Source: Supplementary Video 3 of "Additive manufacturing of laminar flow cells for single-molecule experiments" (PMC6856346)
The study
The authors 3D-print laminar flow cells and test whether they suit single-molecule work with optical tweezers, bright-field and fluorescence microscopy.

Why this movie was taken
It is the protein-DNA example for the single-channel flow cell. This is a purified in vitro system with no cells. One DNA molecule (amplified from lambda phage) is fixed to a PEG-coated coverslip at one end and to a polystyrene bead in an optical trap at the other, stretched to about 95% of its contour length, without flow. Bacillus cereus AlkF, a protein that binds branched DNA, carries the dye ATTO 647N, excited at 647 nm with inclined (HILO) illumination. Bright signal reports the dye; no DNA dye was added, so the DNA is not seen. Single greyscale panel, gamma 1.3, played at half speed. The camera scale is 112 nm per pixel; the analysis used 13.5 ms frame intervals (unit misprinted in the paper), but this file's timing is not stated. No clock or scale bar is visible. The green rectangle and magenta circle are not explained; they are probably analysis overlays.

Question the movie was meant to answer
Can a single labelled protein be detected in this flow cell, and how does its position behave over time relative to the stretched DNA?

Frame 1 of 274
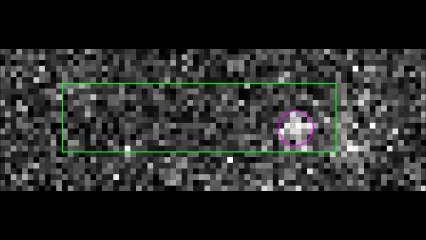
A labelled AlkF protein appears to be held in place near one end of the analysed region, probably on the stretched DNA, since its ATTO 647N dye makes one compact spot inside the circle, about half a micrometre wide. That width is set by the optics, because the protein itself is only nanometres across. A protein this small, free in water, would travel more than a micrometre during an exposure of about 13.5 ms and smear into background, so the spot suggests binding.

The DNA is unlabelled, held taut between coverslip and trapped bead, and its path must be inferred; the rectangle, about 5.4 µm long, probably contains it. A 12 kbp lambda fragment, the length used in related work (PMC8282808), would span only about 3.9 µm. AlkF is a HEAT-like-repeat protein related to the DNA glycosylase AlkD; it binds branched DNA and carries a positively charged β-hairpin thought to reach into the major groove (PMC8282808). This duplex should offer no branches, so any contact is probably nonspecific. Other DNA-binding proteins in that state slide or hop along the helix under thermal agitation, needing no ATP.

The experiment asks whether AlkF does the same: without flow, diffusion should be back and forth and confined to the DNA axis. One frame cannot separate this from protein stuck to the PEG surface, nor prove that the spot is a single molecule.

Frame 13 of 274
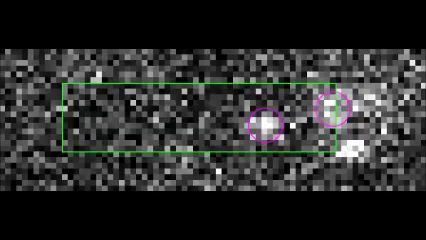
The labelled AlkF moves back and forth along the inferred DNA, as thermally driven one-dimensional diffusion would predict. Its spot steps away from the nearby end of the analysed region, returns partway, reverses twice more, and finishes about 0.6 µm farther in. Sampled steps reach roughly 0.5 µm along the axis, while its sideways position varies by under 0.1 µm. That asymmetry favours a protein held to DNA but free to travel along it, and argues against the earlier alternative of one stuck to PEG. The reversals give no sign of flow or a motor.

If successive file frames are 13.5 ms apart, these steps suggest a diffusion coefficient of order 1 µm²/s. That is fast, perhaps including brief hops, but sliding and hopping cannot be separated here.

A brighter patch beyond that end stays put, so drift of the whole view does not explain the motion; it may be dye on the bead or surface. A second circle now marks weak, off-axis signal in the nearby haze, not clearly another bound protein.

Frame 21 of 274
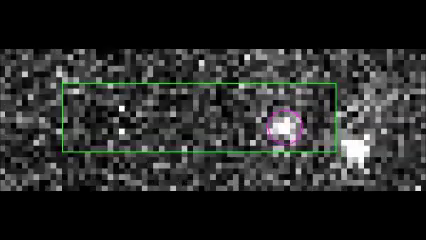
AlkF stays on the inferred DNA and keeps diffusing, now in smaller steps. Its spot hesitates at first, then takes a forward, back and forward course to end about 0.35–0.4 µm closer to the near end, roughly 1,100 base pairs of almost fully stretched duplex. The reversal midway fits a random walk, so this net shift needs no motor or flow.

Steps of about 0.05–0.2 µm give a diffusion coefficient nearer 0.4–0.5 µm²/s, if file frames are 13.5 ms apart. With so few steps, this does not show that AlkF changed its binding mode. Its sideways position varies by only about 0.05–0.1 µm, near the likely localisation error, strengthening the case for confinement to DNA. The spot's flicker probably reflects photon noise.

The second circled signal near the bead or surface haze is gone one frame later. Another is marked for two frames at the far end, about 0.75 µm off AlkF's path, over a glow there that is faint but above background throughout. A label resting on the surface is therefore likelier than a second bound protein.

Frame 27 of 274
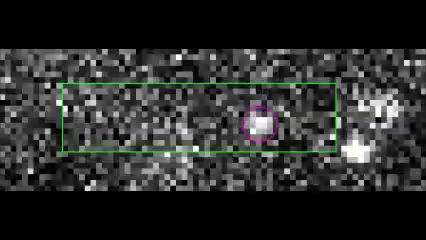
AlkF keeps diffusing along the inferred DNA and reverses direction again. It jitters by less than 0.1 µm, moves about 0.15 µm back toward the near end, then turns inward and makes its largest step, roughly 0.3 µm, last. It finishes about 0.5 µm farther in, roughly 1,500 base pairs, more than undoing the previous net shift. Such uneven steps are expected of a random walk. At 13.5 ms per frame they give about 1 µm²/s, close to the first estimate, so the apparent slowing was probably small-sample scatter. Sideways spread stays near 0.1 µm.

The dye signal weakens and breaks up, then recovers in the final frame, so it has not bleached permanently. Few photons and blur from movement during exposure probably explain this, though dissociation and rapid rebinding cannot be excluded.

Diffuse signal roughly 0.6 µm off the path stays in one place for about four frames, too long for freely diffusing protein, so label on or near the surface is likelier. A new patch in the haze beyond the near end may be unbound or out-of-focus AlkF. Neither shows a second protein on the DNA.

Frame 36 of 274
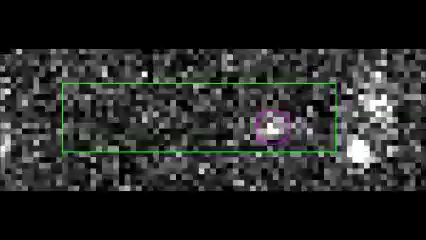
AlkF stays on the inferred DNA but covers less ground, wandering over about 0.25 µm of duplex. It barely shifts at first, moves about 0.13 µm toward the near end, gives up that gain, then heads outward again. It finishes about 0.25 µm nearer that end, roughly 770 base pairs. The mid-course reversal still fits thermal diffusion without flow or a motor.

At 13.5 ms per frame, the steps give only about 0.2 µm²/s. Sideways scatter reaches 0.12 µm, mainly when the dye is dim, so localisation error contributes to even that figure. AlkF may have briefly contacted the DNA more closely, but chance runs of small steps are as likely. This interval alone is weaker evidence for one-dimensional motion than the earlier long excursions.

The dye dims and recovers, so the label remains active. The two patches beyond the near end persist in place, making the earlier suggestion of unbound AlkF there less likely than dye held on the bead or surface.

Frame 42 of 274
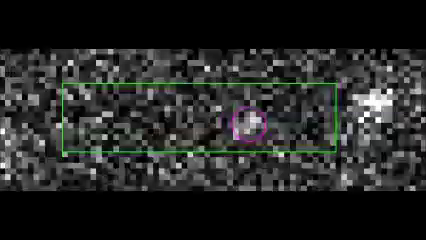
AlkF keeps diffusing along the inferred DNA and regains the ground it lost. It drifts inward in uneven steps, the largest about 0.35 µm, then recoils about 0.25 µm, finishing roughly 0.45 µm farther from the near end, or about 1,400 base pairs. That late reversal fits thermal motion. At 13.5 ms per frame, the steps give about 1.4 µm²/s, so the previous slow stretch was probably chance rather than tighter contact with DNA. Sideways spread is about 0.1 µm overall and much less once the larger moves begin, again favouring confinement to the duplex.

The compact emitter just beyond the near end, about 0.5 µm off AlkF's path, stays bright and then vanishes within one frame, while the diffuse patch beside it persists. Abrupt loss fits a single immobile ATTO 647N label bleaching, blinking or detaching from the bead or surface; one dark frame cannot distinguish these. The tracked AlkF remains visible, so the illumination did not fail.

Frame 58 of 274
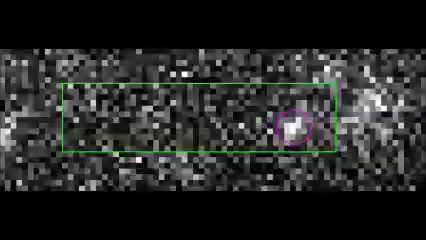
AlkF makes its largest net excursion since the first stretch, about 0.9 µm toward the near end of the inferred DNA, roughly 2,700 base pairs, and it still looks like a random walk. It steps about 0.4 µm nearer in one frame and returns within three, shifts little for several frames, then travels about 0.55 µm nearer, recoils 0.35 µm and advances 0.6 µm. These reversals argue against steady flow or a motor, while sideways spread stays near 0.1 µm.

At 13.5 ms per frame, the steps give about 1.6 µm²/s. That is high among the estimates so far but within the scatter expected from sixteen steps, so it does not show that AlkF has loosened its contact with the duplex or begun to hop.

A circled signal at the far end, about 0.75 µm off the path, appears twice for a frame, at nearly the place where one was marked before. A faint label held on the surface explains this better than noise. The vanished emitter does not clearly return, making bleaching or detachment somewhat likelier than a short blink.

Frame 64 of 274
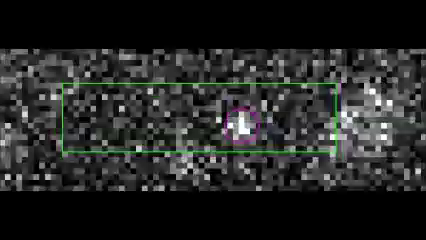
AlkF turns around and travels inward along the inferred DNA, more than undoing its last excursion: it ends about 1.0 µm farther from the near end, roughly 3,100 base pairs. It moves 0.2 µm, pauses for a frame, jumps about 0.35 µm, then takes three steps of about 0.15 µm, with no clear reversal. Such a run alone could suggest drift, but one like it is expected by chance in a long random walk, and the opposite trip just before argues against steady flow or a motor. At 13.5 ms per frame, the steps give about 1.5 µm²/s, within the earlier range, while sideways spread stays under 0.1 µm.

A second circled signal appears for one frame at the near end, almost on AlkF's path. A second AlkF briefly touching the DNA is possible, but fluctuation in the neighbouring haze is as likely. A faint patch about 0.8 µm off the path persists for several frames while AlkF moves, perhaps dye or protein on or near the surface.

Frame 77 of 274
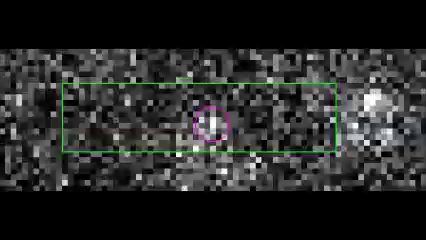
AlkF keeps diffusing along the inferred DNA, ending about 0.6 µm farther from the near end, or roughly 1,800 base pairs. That puts it near the middle of the analysed region, deeper than at any earlier point. It drifts 0.2 µm inward, backs up 0.4 µm, then makes a single-frame move of about 0.5 µm and a further 0.3 µm inward. The backtrack weakens the idea of steady inward drift raised by the previous run. At 13.5 ms per frame, the steps give about 1.4 µm²/s, while sideways spread is under 0.1 µm, so AlkF probably stayed on the duplex throughout.

The dye dims and its spot breaks up during the final fast stretch, consistent with motion blur and few photons; a brief hop off the DNA would look the same.

Beyond the near end, a patch about 0.5 µm off the path brightens in the last frame. It lies on the opposite side of AlkF's path from the emitter that vanished and has been lit all along, so it says nothing about whether that emitter bleached, blinked or detached. The vanished emitter's own site stays dark.

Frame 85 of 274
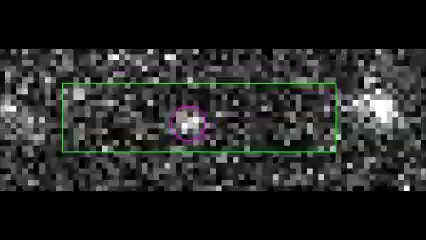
AlkF keeps diffusing and crosses the midpoint of the analysed region for the first time, so it evidently meets no lasting barrier on this stretch of duplex. It takes inward steps of about 0.26, 0.17 and 0.21 µm, turns back by 0.4 µm, then steps inward again, ending about 0.5 µm farther from the near end, or roughly 1,450 base pairs. Sideways spread stays near 0.1 µm. At 13.5 ms per frame, the steps give about 1.3 µm²/s, matching recent stretches. The spot becomes compact again, so its earlier breakup did not mark lasting dissociation.

Beyond the near end, the off-path patch fades, then a stronger signal builds over the last few frames, shifted about 0.2–0.3 µm toward AlkF's path. A further label has probably appeared between the old patch and the path; another AlkF on the bead, or on DNA outside the analysed region, is possible. A signal well off the path, at the corner beside that haze, is circled in two successive frames and is probably part of it rather than a bound protein.

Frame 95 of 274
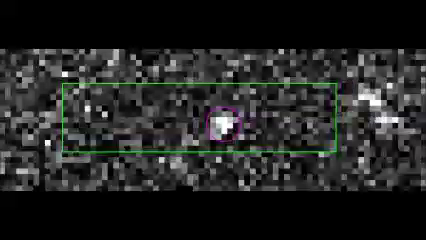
AlkF turns back and recrosses the midpoint of the analysed region, ending about 0.7 µm nearer the starting end, or roughly 2,100 base pairs. It barely moves over the first few frames, shifts about 0.27 µm, lingers with a slight backward step, then covers about 0.45 µm in the last two frames. In the first of those two it leaves only a broken-up signal with no compact spot, as a protein moving fast during one exposure would, though a blink or brief hop fits too. At 13.5 ms per frame, this gives about 1 µm²/s. Such pauses need no special binding site, because small steps are common in a random walk. Sideways spread stays near 0.06 µm, as expected on taut DNA. The dye's final bright, compact spot may reflect less movement during that exposure, or simply more photons.

Beyond the near end, signal flickers between two spots about 0.5–0.6 µm apart, one nearly in line with AlkF's path, so the shift seen there was probably separate emitters taking turns rather than one moving protein.

A diffuse patch over 1 µm off the path brightens for about five frames and then dims to a weak glow that persists. That is too long for freely diffusing protein; sticking to the surface is likelier.

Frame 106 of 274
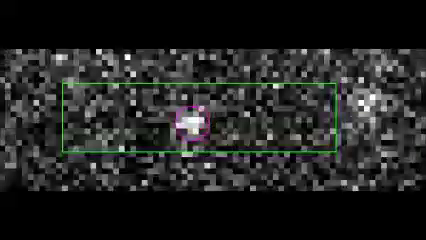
AlkF turns round again and diffuses inward along the inferred DNA, undoing most of its last shift. It moves about 0.8 µm in three frames, passing the midpoint, comes straight back by about 0.35 µm in one frame and drifts back a little further, then makes another inward move of about 0.45 µm and a small recoil. It ends about 0.6 µm farther from the near end, roughly 1,900 base pairs, just beyond the midpoint. That makes repeated passage over the same central duplex without lasting capture, as expected if AlkF finds no branched site there.

At 13.5 ms per frame, the steps give about 1.9 µm²/s, within the scatter for eleven steps, while sideways positions span only about 0.1 µm. The dye spreads out midway and then becomes compact again, so any hop off the DNA was too brief to identify.

Beyond the near end, the signal closest to AlkF's path fades, while the patch about 0.5 µm off the path persists. This supports separate emitters at fixed sites rather than one moving protein, although bleaching, blinking and detachment remain possible for the lost signal.

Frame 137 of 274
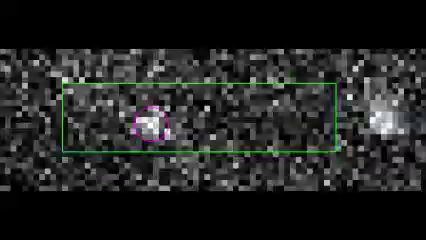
AlkF keeps diffusing along the inferred DNA and reaches its deepest position. It barely shifts at first, moves about 0.6 µm back across the midpoint toward the near end, then turns and, with small recoils, travels inward to finish about 0.8 µm farther from that end, or roughly 2,500 base pairs. Its sideways spread stays near or below 0.1 µm.

At 13.5 ms per frame, displacements over one frame and over six frames both give about 1.0–1.1 µm²/s. The same value at each lag is expected for ordinary diffusion, whereas localisation error alone would make the estimate fall as the lag grows. A compact spot is present in every frame of this stretch and never jumps, so one protein probably stayed bound throughout; any dissociation and rebinding was shorter than a frame.

Beyond the near end, the off-path patch fades and recovers, then the brightest signal appears nearly in line with AlkF's path. Separate emitters blinking remain plausible, but another AlkF arriving on the bead or DNA there cannot be excluded.

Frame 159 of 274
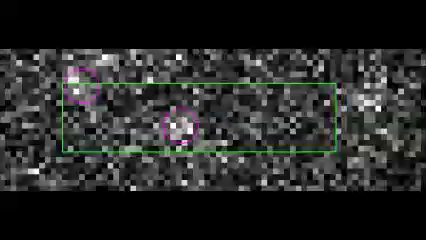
AlkF pauses on the inferred DNA, then resumes diffusing. For about 15 file frames, roughly 0.2 s at 13.5 ms each, it stays within about 0.15 µm in every frame, little more than localisation error; it then moves about 0.5 µm toward the near end in three frames and lingers again. The net shift is roughly 1,800 base pairs.

During the pause the apparent diffusion coefficient is about 0.05 µm²/s, some twenty-fold below AlkF's usual value. In simulated walks with its usual step size, so still a stretch turns up in fewer than one in a hundred movies of this length, so chance is an unlikely explanation. In other work AlkF alternates between a fast and a slow scanning mode, differing about eightfold, and neutralising its positively charged β-hairpin, thought to dip into the major groove, abolishes the distinction (PMC8282808). A spell in that slower, tighter mode probably explains this pause. Contact with a nick, damage, the surface or the tethered end of the DNA remains possible; the pause lies about 3.6 µm from the near end, and a 12 kbp DNA like the one used there would span about 3.9 µm.

Beyond the near end, a very bright emitter lights up for a single frame across the path from the existing signals, at the place where one vanished long before. The in-line emitter fades two or three frames later, so they are separate labels, not one aggregate lost together. The far-end circled signal recurs at its earlier place, probably a label on the surface.

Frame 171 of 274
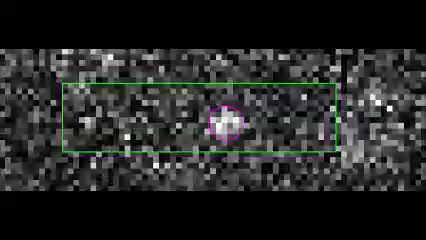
AlkF leaves the site of its last halt and diffuses along the inferred DNA toward the near end, recrossing the midpoint. It first slips about 0.15 µm inward, turns back by about 0.5 µm with one small recoil, barely shifts for a few frames, then takes steps of about 0.1, 0.15 and 0.3 µm, the last across a frame in which its spot is too broken up to be circled. The net shift is about 0.9 µm, or 2,750 base pairs. At 13.5 ms per frame, this gives about 0.8–1.2 µm²/s, back in the usual range, so whatever slowed AlkF earlier was brief and reversible. A run of mostly one-directional steps this short is still compatible with a random walk. Sideways spread is about 0.15 µm, mostly from one frame.

The dye dims midway, when net displacement is small, then brightens. Photon noise or blinking may therefore matter as much as motion blur.

The circled far-end signal is marked in three successive frames at almost the same place, about 0.75 µm off the path, as a faint, surface-stuck label would be.

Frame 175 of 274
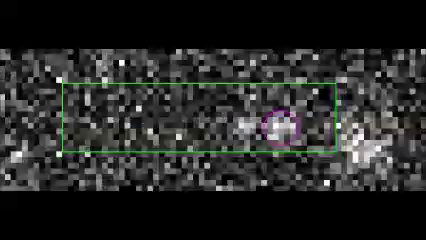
AlkF continues toward the near end of the inferred DNA, ending about 1.1 µm closer, or roughly 3,400 base pairs, though the last step is ambiguous. It moves about 0.2 µm twice, barely shifts, then appears to jump 0.65 µm in one frame. If frames are 13.5 ms apart, that jump is about four times the typical step at 1 µm²/s, so one protein diffusing along the duplex would rarely make it.

That frame also holds a weaker signal within about 0.1 µm of AlkF's previous position, with a dim gap between the two. One protein that moved quickly during the exposure could have left photons at both places, and a brief hop off and back onto the DNA would look like this. A second AlkF binding nearby, with the tracking circle switching to it, would look the same. Total light along the path rises by about half in this frame, which favours a second label. Both signals lie near the usual path, with sideways spread under 0.1 µm.

Beyond the near end, a diffuse signal lights up about 0.6 µm off the path, at the place where an emitter was lost early in the movie. That site has been dark for most of the time since, so another AlkF sticking there briefly is as likely as a blink.

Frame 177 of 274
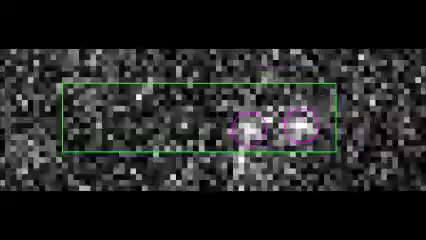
Two labelled AlkF proteins now appear to share the inferred DNA. Separate compact ATTO 647N spots persist over two successive frames, and their spacing grows from about 0.8 to 1.0 µm, roughly 3,100 base pairs. One protein would have to shuttle between both places within each exposure to mimic this, so the previous 0.65 µm "jump" was probably the tracking circle switching proteins, not a hop. The light along the path is now about twice what it was with one spot, as two labels should give.

The protein farther inward shifts by no more than 0.1 µm per frame and is probably the original, while the likely newcomer steps about 0.2 µm twice toward the near end. At 13.5 ms per frame, those steps match about 1.5 µm²/s. Their differing motions suggest independent diffusion, not flow or a shared motion of the DNA. The newcomer probably bound from solution, although two AlkFs separating from one spot cannot be excluded.

Beyond the near end, the off-path emitter goes dark, after only about five lit frames, as brief sticking or a blink would. It coexisted with both proteins earlier, so it did not become the newcomer.

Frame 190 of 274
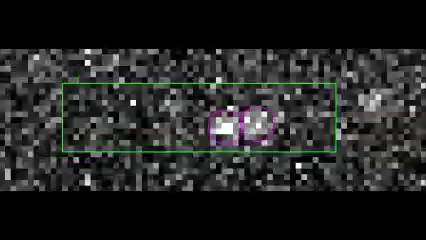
The two AlkF proteins approach each other on the inferred DNA until their diffraction-limited spots merge, separate, and merge and separate again. Their spacing first widens to about 1.7 µm as the newcomer reaches the near end of the analysed region. It then shrinks to 0.7 µm as the newcomer moves 0.45 µm inward and the original 0.4 µm outward. Such opposing motion strengthens the case for independent diffusion over flow or shared DNA motion.

When they meet, the signal becomes much brighter for three or four frames and is stretched along the DNA, as expected if two labels lie side by side. It dims, but in the next frame two weak spots stand 0.6 µm apart, so neither protein had gone; they overlap again in a bright spot and end as two spots 0.65 µm apart. Both therefore probably stayed bound throughout, although a quick replacement from solution would look the same. Their identities are lost during each overlap, so the frames cannot show whether they collided, swapped places or briefly associated. The inward shift of both by the end is probably chance, though brief contact could contribute.

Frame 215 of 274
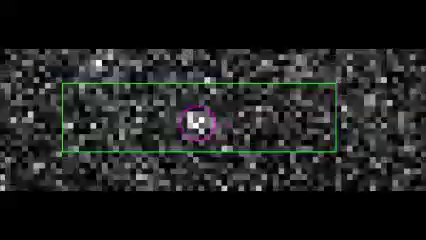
The inferred DNA goes from two labelled AlkF proteins to one. Their dyes first merge again into one very bright spot that lasts about five frames and wanders some 0.4 µm inward. It is stretched along the DNA, about 0.7 µm against the usual 0.5 µm, so the two proteins probably lie near each other rather than locked together; independent walkers often stay unresolved this long. Then, between one frame and the next, the light drops by about half to the level of a single label and stays there. One protein probably left or its dye bleached, and such a single step supports one label per spot.

The remaining AlkF wanders within about 0.5 µm for the next seventeen frames, then moves inward to about the midpoint. At 13.5 ms per frame, its displacements give about 0.6–0.7 µm²/s: somewhat slow, but this is ordinary diffusion rather than another pause.

A second compact signal appears on the path about 1.75 µm farther in and lasts a single frame. A very short-lived AlkF binding from solution is likely; bleaching would look the same. A bright signal beyond the far end, in line with the path, had disappeared two frames earlier; it is probably separate, because sliding 2 µm so quickly would be very improbable, though release and rebinding is not excluded.

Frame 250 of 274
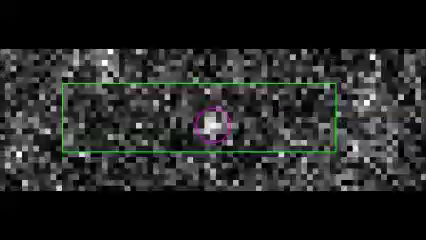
A single labelled AlkF makes the longest excursion so far along the inferred DNA, out toward the near end and back. It lingers near the midpoint, then its dye breaks up for one frame into a weak signal on the path. In the very next frame a compact spot is back, about 0.5 µm nearer the near end, and it goes on in small, reversing steps until it lies about 1.8 µm from its deepest point. Fast movement smearing few photons, a blink, or a brief hop could explain the dim frame, and a second one follows later with almost no change of position. Gaps this short, with the walk continuing close by, make loss and replacement by another AlkF unlikely.

AlkF then turns back and regains about 1.4 µm. The whole excursion nearly cancels, leaving a net shift of about 0.3 µm, or 900 base pairs, toward the near end, as expected without flow or a motor. At 13.5 ms per frame, the steps give about 1.2 µm²/s. Sideways spread stays near 0.1 µm.

No second compact spot persists on the DNA; one signal beside AlkF lasts a single frame and lies about 0.25 µm off the path. Departure or permanent darkening of the other AlkF thus becomes likelier than lasting association. Beyond the near end, the off-path patch dims and then returns, again favouring blinking.

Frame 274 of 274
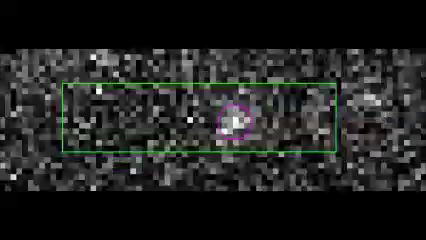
AlkF ends the movie still diffusing along the inferred DNA. It first slips about 0.3 µm inward, reaching the midpoint, then moves about 0.7 µm toward the near end, recoils about 0.35 µm and drifts that way again, for a net shift of about 0.4 µm, or 1,300 base pairs. Three times its spot is too dim to be circled for a single frame, and each time it reappears close by, so brief blinks or too few photons are likelier than departure. At 13.5 ms per frame, the steps give about 0.75 µm²/s, within the earlier scatter. Sideways positions span about 0.2 µm, probably localisation error from the broken-up, dim spot.

A weak signal appears once, close to the path and about 1.7 µm nearer that end. It could be a brief binding event or noise.

Over the movie, repeated reversals along one axis support thermal diffusion of labelled AlkF on duplex, at about 1 µm²/s. In other work the theoretical ceiling for AlkF following the helix is 0.80 µm²/s, yet its diffusion did not depend noticeably on salt, so hopping was not supported for the wild-type protein (PMC8282808). The small excess here may mean hops, but a frame interval slightly longer than 13.5 ms would remove it. Because identities were lost when two spots merged, this need not be the first AlkF.

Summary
Purified AlkF binds duplex DNA held taut between coverslip and trapped bead, and thermal agitation then moves it along the helix. Its ATTO 647N dye reports position; the DNA path is inferred. If file frames are 13.5 ms apart, the movie lasts about 3.7 s. From frame 1 to 106 (0–1.4 s), a labelled AlkF wandered from near one end of the analysed region to its middle, reversing repeatedly. It went deepest around frame 136 (1.8 s), stayed nearly still until frame 152, about 0.2 s, and was moving again by frame 159 (2.1 s). A second spot appeared on the path at frames 175–177 (2.4 s), doubling the light there, probably another AlkF binding from solution. The two spots merged and separated twice by frame 190 (2.6 s), losing their identities, and merged again. Between frames 196 and 197 the light halved in one frame, so one protein left or its dye bleached. The remaining AlkF was still diffusing at frame 274. Separate emitters off the path, probably on the bead or surface, flickered, and one beyond the near end was lost abruptly at frame 42.

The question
The movie answers this partly, and its main point well. A compact spot is found in nearly every frame, and its position wanders back and forth along one axis over almost 3 µm, while sideways spread stays near 0.1 µm. This supports one-dimensional diffusion on DNA, about 1 µm²/s at every lag from one to ten frames, without evidence of flow or a motor. Two resolvable spots at frames 176–190, twice the light while both are present, and its fall in a single step to the one-spot level together support single-label sensitivity. Three limits remain: the DNA is unseen, the frame interval is assumed, and overlap of the two spots means one trajectory cannot be followed confidently throughout.

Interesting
1. AlkF paused for about 0.2 s between frames 136 and 152, with an apparent diffusion coefficient some twenty-fold below its usual value. Chance is an unlikely explanation. AlkF is known to switch between fast and slow scanning through a positively charged β-hairpin that can enter the major groove (PMC8282808), so a slow spell is the best guess. A nick, surface contact or the DNA's far end could also hold it. Confidence is moderate that the pause is real and low on its cause. Comparing the hairpin mutant, and mapping pauses over many molecules with the DNA ends marked, would test this.

2. Two AlkF spots met repeatedly around frames 182–196. I am confident that two labels were present, because the light doubled and then halved. The merged spot was stretched along the DNA, so lasting tight association is unlikely, but whether they collided or exchanged places is unknown. Labelling AlkF with two different dyes would show whether they can pass each other.

3. Diffusion near 1 µm²/s slightly exceeds the 0.80 µm²/s ceiling calculated for AlkF following the helix (PMC8282808), which would suggest hopping. That work, however, found no noticeable salt dependence for wild-type AlkF, so no support for hopping, and similar recordings there were made at 30–75 frames per second. Confidence is low, because a longer frame interval would bring the value below the ceiling. Confirming the interval comes first; then many trajectories at several salt concentrations.

